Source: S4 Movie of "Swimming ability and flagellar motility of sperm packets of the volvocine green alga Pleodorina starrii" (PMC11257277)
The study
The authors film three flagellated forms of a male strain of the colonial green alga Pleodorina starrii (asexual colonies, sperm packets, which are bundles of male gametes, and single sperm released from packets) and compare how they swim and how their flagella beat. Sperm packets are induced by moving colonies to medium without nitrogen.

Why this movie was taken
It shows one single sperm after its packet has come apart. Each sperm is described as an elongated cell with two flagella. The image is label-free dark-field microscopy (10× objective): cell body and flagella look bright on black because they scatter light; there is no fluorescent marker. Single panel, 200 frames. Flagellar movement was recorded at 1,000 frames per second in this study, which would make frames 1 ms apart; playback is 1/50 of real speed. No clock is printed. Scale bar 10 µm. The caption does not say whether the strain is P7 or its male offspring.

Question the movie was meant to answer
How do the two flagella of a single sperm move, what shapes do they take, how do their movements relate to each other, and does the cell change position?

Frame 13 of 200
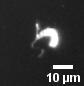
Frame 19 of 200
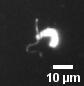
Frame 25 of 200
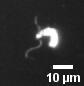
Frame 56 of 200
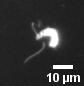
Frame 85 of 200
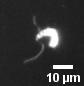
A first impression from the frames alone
The upper flagellum changes the lean of its arm according to its partner's phase, by more than body rocking can explain. Seen: the arm leans away from the body at frames 35, 56-57 and 137, but stands more upright at frames 13, 97, 182 and 200. In the kymograph its streak is strong in the beats starting near frames 6, 67, 87, 148 and 169 and weak or off the line in those near 48 and 128, which are about 81 ms apart. The upright beats occur when the lower flagellum also has an arm extended; at frames 56 and 137 the lower one has none. Inference: the body rocks only a few tenths of a micrometre, a turn of a few degrees at most, so rigid rocking should not produce this lean. Fluid flow from the partner, a basal link, or a turn of the beat plane could do so. This would be coupling that changes shape without locking rhythm.

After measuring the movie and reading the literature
Sperm flagellum's lean tracks its unsynchronised partner's phase
In one algal sperm whose two flagella beat at different steady rates, the upper flagellum leaned out strongly in only 2 of 10 beats, both when its partner was starting a bend too; whether the partner causes this was not tested.

No test of cause was possible: the partner was never stopped or removed, only one cell was filmed, and depth was not recorded. What follows is a correlation.

A released Pleodorina sperm carries two flagella that here keep different steady rhythms: the upper beats every 19-21 frames, the lower every 25-29. The paper says they do not synchronise. The question is whether they nevertheless feel each other.

The first reader's observation holds. At matched stages the young upper arm stands nearly upright in some beats and leans well out in others. Of ten beats, two lean strongly (33 and 28 degrees), and these are the two that begin together with a lower bend; the other eight lean 3-20 degrees. A cosine of lower phase explains 76% of the variance (shuffle p = 0.007), and a second measure agrees. Body rotation in the image differs by only 2.9 degrees between beats, far too little for rigid in-plane rocking to explain it.

Several results hold the claim down. At nearly equal phase, about 0.2, three beats lean 20, 7 and 3 degrees. A fit to the first five beats ranks the last five fairly well (r = 0.77) but overpredicts four of them. The rhythms are nearly 4:3, so the same pairings return every 81 frames and only 2.5 returns were filmed; an order-preserving test cannot go below p = 0.1, and an internal 81-ms cycle would look much the same.

The geometry is also open. Upright arms are brighter (r = -0.72), which hints that the arm or beat plane turns relative to the viewer. Leaning arms show an open hook by eye, but light in that zone does not follow lean (r = -0.04). A roll of the cell or neck could do the same: in-plane motion explains only 62% of body-halo changes, the neck edge moves slightly with lean, and the saturated body hides roll. Evidence for a mutual effect is weak: one of two coincident lower beats is clearly different.

The other four movies cannot repeat the test. In the text and figures opened the paper reports asynchrony, not partner-dependent shape. The nearest published result is fluid-driven waveform change between separate, locked Volvox cells; joined but unlocked Chlamydomonas flagella drift like isolated oscillators. Mechanical interaction without locking is my best reading, at about even odds, for this one cell. Longer recordings at other rhythm ratios and one-flagellum sperm would decide.

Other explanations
1. Out-of-plane roll or tilt of the cell or neck when both flagella push together (about 30%; partner-dependent, but rigid movement and not shape coupling). For: brightness changes with lean; body carries both beat frequencies; a rigid in-plane fit explains 62% of body-halo variance, with residual modes at 20, 26 and about 85 frames; upper neck edge moves with lean (r = 0.62, beat range 0.44 px). Against: the measured body edges move only 0.1-0.5 px between beats; but the body is saturated and roll cannot be measured.
2. Intrinsic modulation of the upper flagellum at about 81 ms, unrelated to its partner (about 15%). For: near 4:3 rhythms make it indistinguishable over 2.5 cycles; lag-4 correlation 0.88. Against: it would have to match the pairing period by chance; one lower beat (128) is odd at the same moment.
3. In-plane rigid rocking alone (under 3%): 2.9 deg against 30 deg.
4. Tracking, overlap or display artefact (under 3%): the lean is plain in unprocessed frames at matched stages.

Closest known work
Nearest: PMC4113993 (opened): separate, pipette-held Volvox somatic cells change each other's waveform by fluid coupling alone. Same: a neighbour alters waveform. Differs: separate cells, phase-locked, compared across spacings. Left as new: in one joined, unlocked pair of a male gamete, lean varies with drifting relative phase while the beat intervals stay regular.
PMC8323821 (opened): isolated Chlamydomonas flagellar apparatus with large frequency mismatch drifts like two isolated oscillators. Same: joined, unlocked. Differs: no shape modulation by partner phase in the passages read.
PMC3973360 (opened in passages) and PMC7616080: in slips or antiphase, Chlamydomonas waveform switches to an attenuated, faster mode. Differs: discrete gait with a frequency change.
PMC11098555 (opened in passages): basal coupling far stronger than flow coupling in Chlamydomonas. Differs: synchronous beating.
PMC7616081 (opened in passages): waveform noise and recurrent beat intervals, relevant to the intrinsic rival. PMC7617974 (abstract only): persistent non-planar beat.

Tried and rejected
A ridge tracer that climbed from the neck ran onto the body edge, so a check's lean, R2, p and brightness are discarded; its hook-zone intensities, its lower-flagellum directions and onset list do not use the tracer and are kept, including the unfavourable hook result. Phase from two principal components gave about 7.5 and 5.8 turns, inconsistent with visible beats, and was not used. The polar lean is squeezed by body light and kept as a check only; with that measure, body-halo rotation correlates with lean at r = -0.51 while the axis measure gives +0.49, so the sign of the rotation link is not established. Body-edge analysis stopped with an error after eight edges, so tail width and neck thickness were not obtained. The claim that the effect is mutual was narrowed to weak. Stopping the partner cannot be tested with these files.

